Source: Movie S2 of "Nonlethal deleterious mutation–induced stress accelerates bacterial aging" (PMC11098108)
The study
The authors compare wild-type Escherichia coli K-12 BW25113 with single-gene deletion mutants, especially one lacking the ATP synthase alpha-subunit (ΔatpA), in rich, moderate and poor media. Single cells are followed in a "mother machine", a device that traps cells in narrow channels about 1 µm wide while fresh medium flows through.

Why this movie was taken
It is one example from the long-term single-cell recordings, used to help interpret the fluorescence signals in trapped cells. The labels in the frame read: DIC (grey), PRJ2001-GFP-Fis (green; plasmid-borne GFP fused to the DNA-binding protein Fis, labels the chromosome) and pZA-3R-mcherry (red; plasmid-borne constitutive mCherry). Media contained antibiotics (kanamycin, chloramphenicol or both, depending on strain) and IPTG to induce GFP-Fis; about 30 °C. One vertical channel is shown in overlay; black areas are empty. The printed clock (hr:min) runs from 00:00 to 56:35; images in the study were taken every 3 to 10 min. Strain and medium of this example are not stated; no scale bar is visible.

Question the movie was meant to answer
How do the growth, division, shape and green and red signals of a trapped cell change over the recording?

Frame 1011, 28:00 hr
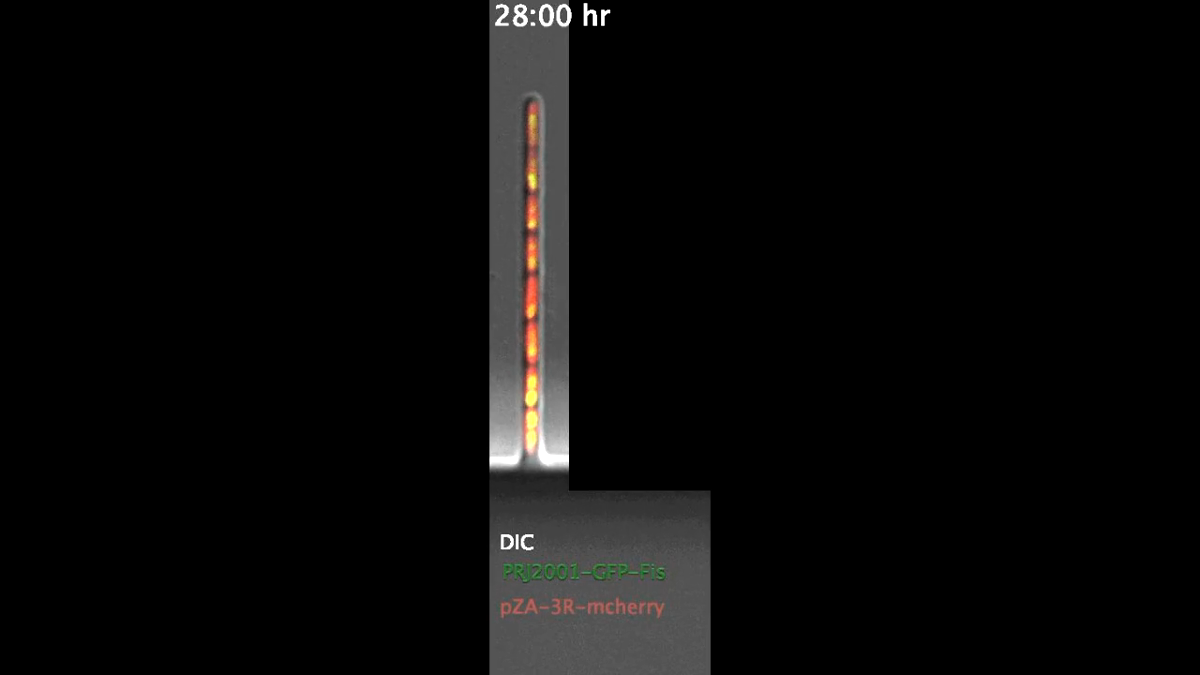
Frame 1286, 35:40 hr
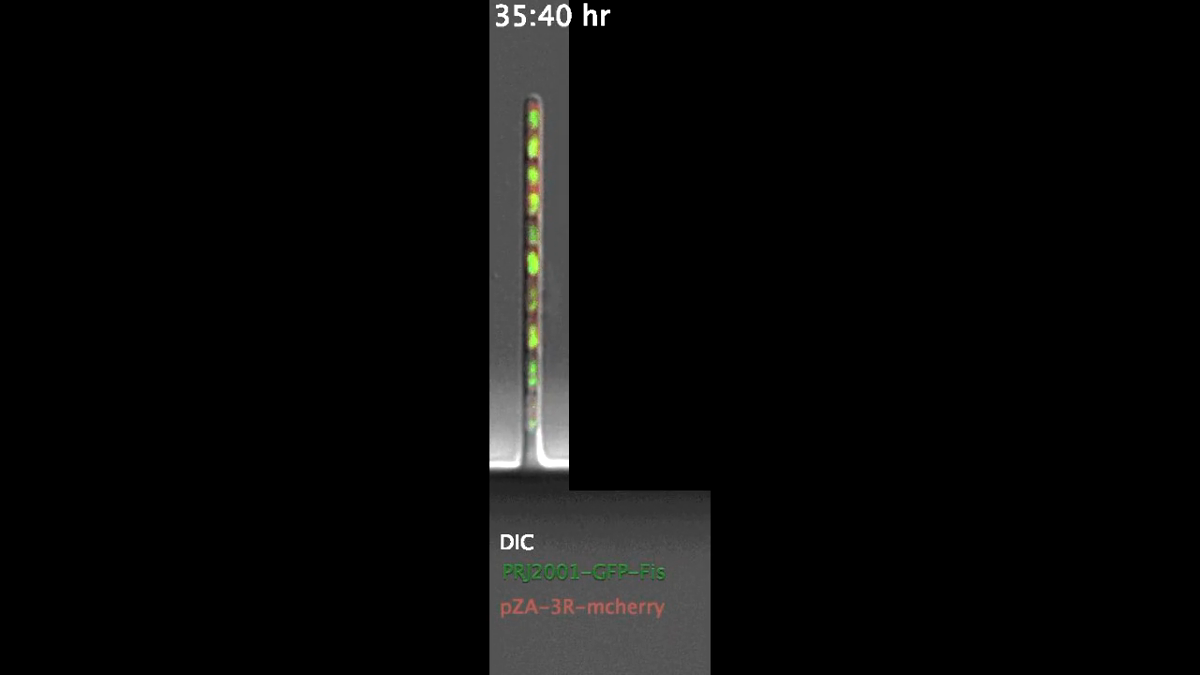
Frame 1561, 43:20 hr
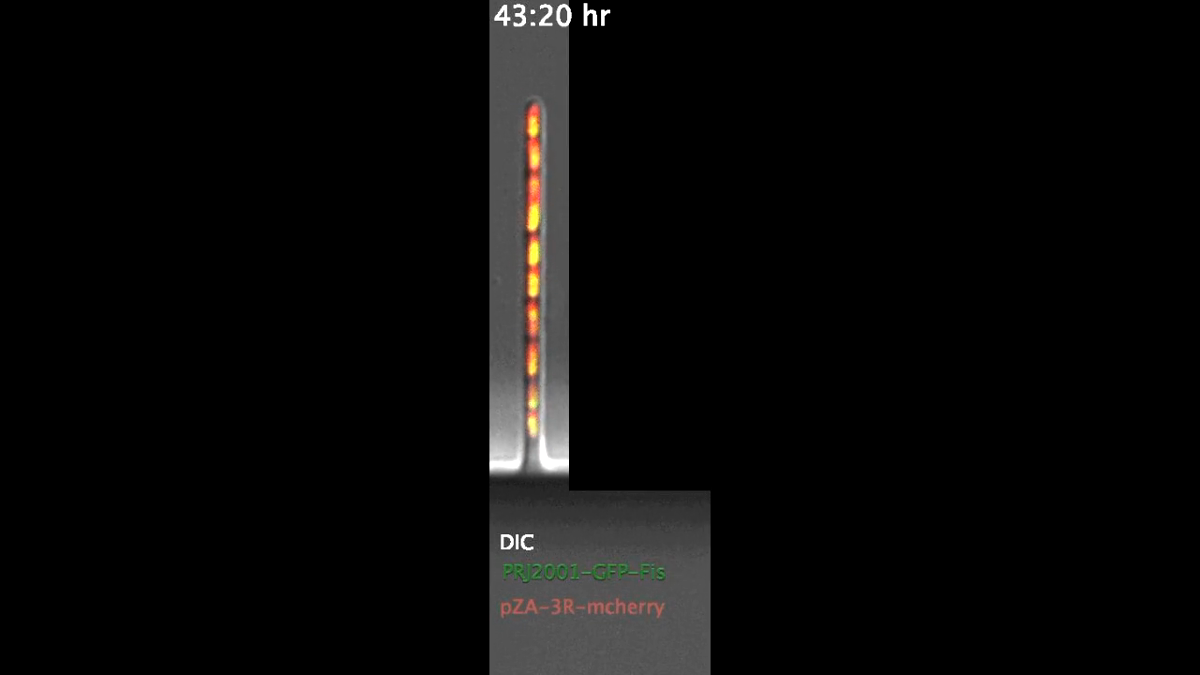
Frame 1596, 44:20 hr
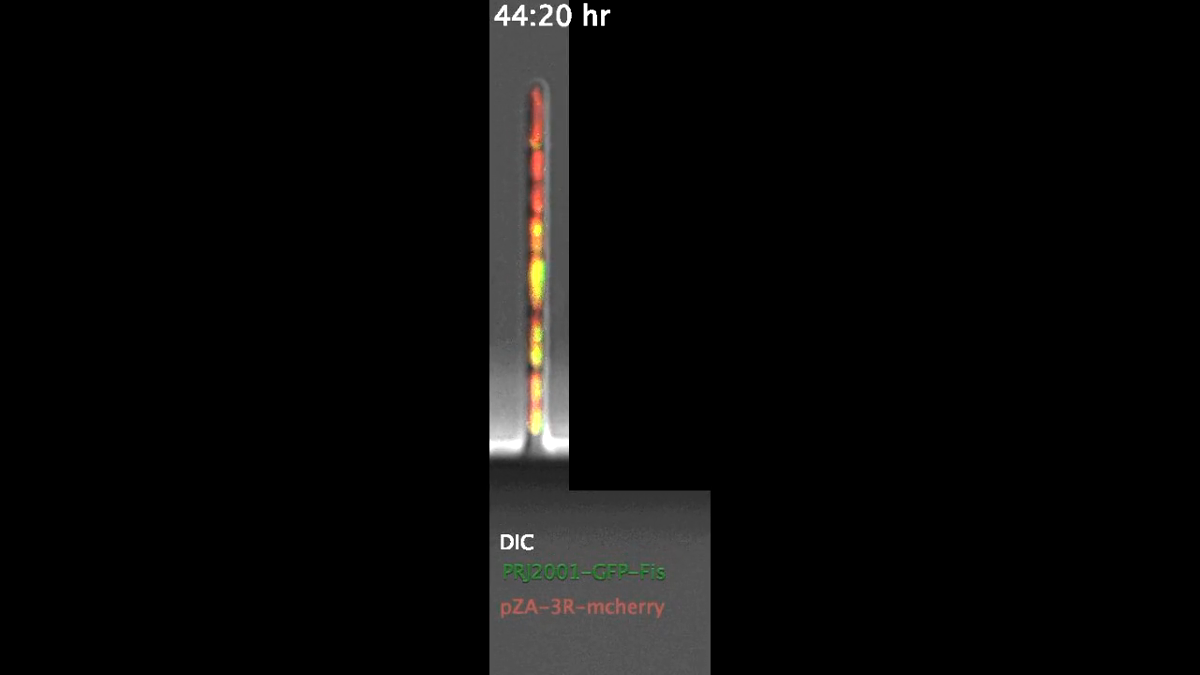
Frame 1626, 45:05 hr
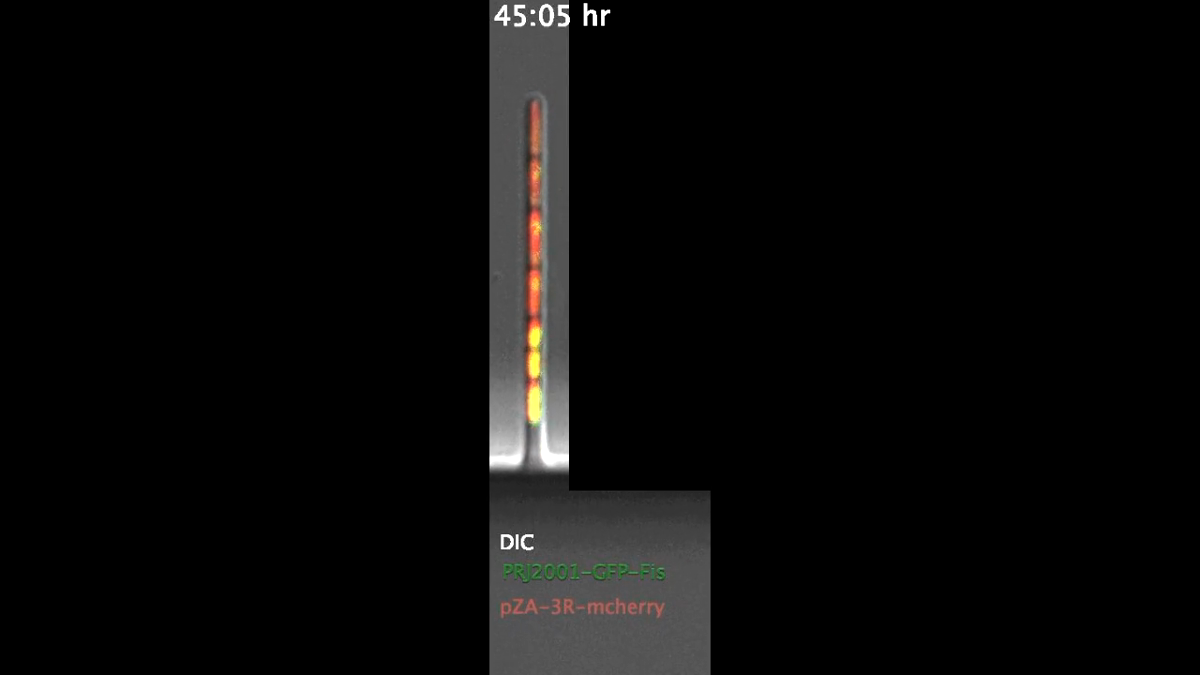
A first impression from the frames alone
Sharp, inherited and reversible mCherry states spread outward at the growth rate. Seen: at 31:20-33:05 mCherry-poor inner cells abut mCherry-rich outer cells in the same image. The low zone roughly doubles in 70 min, matching file growth. The reverse boundary, with rich cells behind poor ones, spreads from 40:45. Established: a stable protein is diluted about twofold per generation, and multicopy plasmid number can vary between cells. Inference: a change in the closed-end lineage, probably in plasmid copy number or promoter state, is inherited for several generations and then reverses. Memory this long is unexpected if copy-number control corrects deviations within a generation or two. Exposure or focus cannot make a sharp step between neighbours in one image.

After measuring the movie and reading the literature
Related bacteria share red-protein levels, then forget
In a row of trapped bacteria, family branches can differ severalfold in a plasmid-made red protein, and the borders ride outward with growth, but passing on stable protein plus random production is enough to explain it.

A test that came out against the proposed meaning comes first. If branches of the family inherited different rates of mCherry production, differences between neighbours should outlast simple dilution. Following every time point along growth tracks, without choosing by eye, they do not: after one hour 0.05-0.39 of a difference remains at the central growth rate, and at most 0.54 in any setting, against 0.51 for dilution. The method does detect a two-hour production memory in synthetic files (0.83). Imperfect tracking lowers the real values, so memory is unsupported rather than disproved.

The observation itself is real. In one trapped file of E. coli, cells poor in plasmid-made mCherry lie against rich relatives, and the border rides outward. Both named boundaries move at the growth rate: 0.63/h with a threefold ratio (23 of 23 frames), and 0.83/h with a fourfold ratio of opposite sign (21 of 21). GFP texture gives 0.65 and 0.80/h independently. Successive strips show the families. Clipping and flicker spoil exact ratios, but a common brightness change cannot make a travelling step within an image.

In all four boundaries that I picked, contrast failed to decay, which first suggested heritable production. But they were picked because they persisted. In simulated files with random production, stable protein and no production memory, the best tracks picked in the same way also have slopes spread around zero. Of the four best real tracks, one, near 31 h, rises slightly faster than the null's 95th percentile. The null does not match both the within-file and the mother-lineage variation at one noise level, so it is a guide, not a final model. Near-zero production in poor branches also depends on the unknown display floor.

The simplest account is ordinary: production fluctuates, stable protein is inherited and diluted, and growth spreads each fluctuation into a block of relatives. Mother-lineage memory of 2.1 h is within the dilution range. Why production fluctuates is untested. Broad p15A copy-number distributions make plasmid noise plausible; cell-wide changes may add, since red and green co-vary. No plasmid was counted.

The source figures that show single cells do not plot mCherry, and Movie S1 lacks it. The same laboratory already reported that protein from a constitutive plasmid promoter is remembered for at most about two generations. The movie illustrates that result.

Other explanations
1. Heritable synthesis state (plasmid copy number or promoter) lasting over two generations: about 20%. For: in 4 of 4 eye-selected boundaries the contrast did not decay (slopes 0.83, 0.06, 0.06, 0.29/h, against -0.63 to -0.82 expected), and poor sides fell at -0.62 (CI -1.02 to -0.27) and -0.70/h (-0.88 to -0.51). Against: those were selected, memoryless simulations give similar slopes, the unselected test shows no excess, and a floor of 20 grey levels cuts the declines to -0.31 and -0.37/h.

2. Cell-wide expression changes: red and green co-vary within frames, r 0.56 overall, 0.30-0.86 by window. May contribute to the variable synthesis; shared optics not excluded.

3. Exposure, focus or display scaling as sole cause: about 3%. A common gain cannot make a travelling step within one image; inner cells did not jump when rich cells left at frames 1193-1201.

4. mCherry-plasmid loss: unlikely in the inner low lineage, which regains red; untestable in the outer poor clade, which washes out. About 7%, overlapping rival 1.

5. Slow mCherry maturation could delay the decay of contrast; not tested.

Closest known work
Nearest: PMC7932692 (passages read), same laboratory, E. coli sister pairs at 32 C, GFP from a constitutive promoter on a medium-copy plasmid (lambda PR in the supplement): sisters start equal, diverge within two cycles, memory at most 2 generations, and plasmid expression is suggested as a reason. Same: timescale, promoter, device type. Differs: pair variances rather than boundaries in a file. Left as new: only the picture of blocks travelling along a channel.

PMC7935883: p15A mean 9, SD 11, 3% of cells without plasmid; uneven partition plus replication feedback. Differs: no lineages in the passages read.

PMC10960800: variable copy number and GFP in microfluidic lineages; differs in its antibiotic-survival question.

PMC5168713: fluorescence classes differ in ColE1 copy number; p15A among the homogeneous populations, mild evidence against.

PMC3902917: ColE1-type plasmids partition randomly.

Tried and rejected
My earlier claim that differing heritable synthesis was shown: withdrawn after the unselected contrast test and the selection null. Fixed boundary: lower contrast in 4 of 4 fits. Per-frame autoscaling: no jump when rich cells leave. Long average memory: within the null. Limits of the null: at the lowest noise it matches within-frame variation (CV 0.44, real 0.42) but not mother CV (0.41, real 0.62); at the highest it matches mother CV (0.59) but not within-frame (0.70). So slow file-wide change exists in the data that the null lacks. Two scripts failed and were rewritten.

